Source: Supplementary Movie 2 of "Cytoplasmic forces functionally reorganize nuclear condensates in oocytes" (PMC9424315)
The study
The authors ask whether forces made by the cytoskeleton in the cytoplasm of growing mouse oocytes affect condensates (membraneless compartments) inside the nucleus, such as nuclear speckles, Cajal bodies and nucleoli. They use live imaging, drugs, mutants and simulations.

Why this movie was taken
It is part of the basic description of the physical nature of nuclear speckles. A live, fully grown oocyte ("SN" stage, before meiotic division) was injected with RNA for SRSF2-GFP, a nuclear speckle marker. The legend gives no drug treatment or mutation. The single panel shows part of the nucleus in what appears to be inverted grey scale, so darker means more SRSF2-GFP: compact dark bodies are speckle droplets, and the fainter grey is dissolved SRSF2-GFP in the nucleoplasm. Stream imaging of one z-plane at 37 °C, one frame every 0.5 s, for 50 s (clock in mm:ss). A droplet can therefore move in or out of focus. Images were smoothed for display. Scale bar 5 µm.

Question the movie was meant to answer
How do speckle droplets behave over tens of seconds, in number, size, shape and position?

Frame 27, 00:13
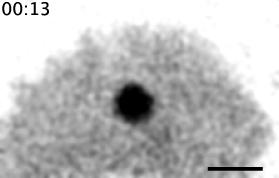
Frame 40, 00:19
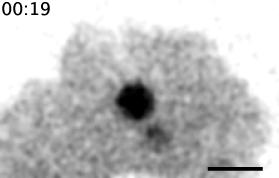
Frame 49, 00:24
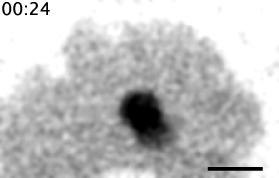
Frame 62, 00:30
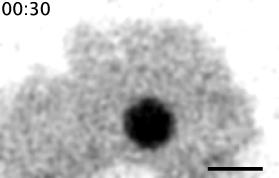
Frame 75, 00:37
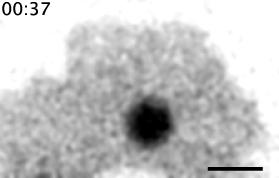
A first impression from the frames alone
The faint partner was probably nearly as large as the visible speckle: product size and landing point agree. Seen: before contact one speckle is sharp and about 3.5 µm wide, while its partner is faint and about 2.6 to 3 µm wide. The product is about 4.5 µm wide. By eye, its centre lands roughly halfway along the line that joined the two earlier centres. Established: if volume is conserved, a 4.5 µm sphere made from one 3.5 µm sphere needs a second of about 3.6 µm, and fusion without outside force keeps the centre of mass. Inference: two independent routes suggest near-equal partners, with only a cap of the second in the focal plane. The fusion would then have been strongly three-dimensional, and single-plane movies would underestimate both speckle number and partner size. Drift during fusion and blur at the edges limit the precision, and the first speckle may not have been cut at its equator.

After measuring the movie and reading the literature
The faint merging droplet may have been full-sized
In one filmed merger of two speckle droplets in a mouse egg nucleus, the droplet that looked small and faint was probably larger than it looked because much of it lay outside the filmed plane, but a really smaller and dimmer droplet cannot be ruled out.

Speckle droplets in a fully grown mouse oocyte nucleus merge like liquids. In this film a crisp droplet meets a faint one at about 22-23 s and a nearly round product follows about four seconds later. The question is whether the faint partner was small, or large but mostly outside the filmed plane.

The decisive test, a z-stack or unsaturated intensity sum of this event, cannot be made from the movie: one plane, smoothed, cores clipped at black. The one control I could run on the size rule went against it. In Movie 3's single-plane fusion, droplets of 2.02 and 1.76 µm should give 2.39 µm if volume adds; the product measured 2.69 µm. The same excess here would shrink the inferred partner to about its visible size. Product size alone is therefore weak evidence.

What is seen holds. The crisp droplet is about 3.5 µm, the partner's image about 3 µm, the product about 4.55 µm, and the product centre lies 0.49-0.59 along the line joining the two, jitter about 0.08. Taken at face value, size and landing each point to a partner near 3.3-3.9 µm. A 2.6-3.0 µm partner should have landed at 0.29-0.39. Landing is now the stronger route, though in Movie 3 the same test erred by up to 0.12. The partner's contrast also roughly doubles before contact while the crisp droplet is steady, as expected of something moving in z.

Simulated images show why appearance cannot settle it. If both droplets are equally bright, the partner's width and faintness need a diameter of about 3.75-4.6 µm, lying 1.5-2.25 µm off-plane; but a level, half-bright 3.0 µm partner fits about as well. Contact distance alone adds little.

So, for this one event of one, a partner larger than its image is probable (about 0.78); near-equal partners are somewhat more likely than not (about 0.6). The depth, and equal brightness, are inferred.

The paper shows what looks like the same fusion in Supplementary Fig. 3i, with outlines that, read as spheres, do not conserve volume. I found no comment on partner size in the text, Fig. 2 or Supplementary Fig. 5. Its droplet counts were made in 3D with maximal surfaces, so they are not affected by this caution. Section geometry is standard stereology, and nucleolus studies already measure each body in its own focal plane. This is a reading caution for one movie, not new biology.

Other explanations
1. Partner really about 3 µm, level and intrinsically dimmer. For: fits image and contact distance at frame 46 (3.18 µm against a 3.24 µm reach; 3.45 µm one frame earlier); with the Movie 3 size excess it also fits product size. Against: landing point and fade-in. About 0.15.
2. Partner about 3 µm or less, equally bright, off-plane. Against: poorest image fit, landing. About 0.04.
3. First droplet cut well off its equator, product seen nearer its equator. A 4.3 µm true width leaves a 2.4 µm partner and landing about 0.15; seen 0.5-0.6. Width is steady at 3.38±0.04 µm over frames 1-25, as near an equator, though steadiness would also follow if z did not change. About 0.04 as full account; a modest version is likely.
4. Product flattened in z, or fusion carried by nuclear flow. Outline shift of about 4 px, frames 44-57, is opposite to droplet movement; correcting for it gives a fraction near 0.65, a larger partner, but the outline's left and right halves disagree. About 0.1.
5. Partner much larger than the main droplet (over 4.4 µm): image fit allows 4.6 µm (misfit 0.72); landing up to 0.63 allows it. About 0.12. Rivals overlap.

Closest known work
PMC10022809 (opened by passages): nearest in principle; spheres cut off-centre appear as smaller caps and 'lost caps' bias counts and sizes. No fusion.
PMC6879204 (opened by passages): human nucleoli; each area taken in its own focal plane within a z-stack, spherical volume computed, fusing pairs tracked. Handles the same problem by z-stack; no hidden-partner inference in passages read.
PMC9424315 (source; opened): shows this fusion and outlines, does not size the hidden part.
PMC7946874 (opened by passages): condensate and nucleolar fusion as maximum projections.
PMC4698694 (abstract only): out-of-plane motion of coalescing water drops by depth from defocus.
Left as new: only applying known section geometry plus landing point to this one event.

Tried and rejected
Against or null: Movie 3 NSN size rule failed (2.39 predicted, 2.69 seen; product still elongated, axis ratio about 0.8; small droplets, so blur and focus matter more). Movie 3 SN as focus control: contrast dips and edge blurs near frames 49-69 but fitted width does not fall with it (correlation -0.42): fading only. Contact geometry alone: weak, still allows 2.63 µm and 11% at or below 3.0 µm, and adds nothing to the combined estimate. Half-bright small partner fits the image as well as a large one. Intensity conservation: clipped. Nucleolus registration: no pixels found. Movie 5: fixed threshold poor, SN unusable; local half-max sums of D³ unstable early (143-232) but 126, 118, 128, 117 in frames 5-8; one pairing predicts 4.27, seen 4.27, chosen after the fact, while the third droplet changes 3.69→3.40. Movie 6 too crowded; Movie 4 viewed only. Movies 1 and 7 not opened.

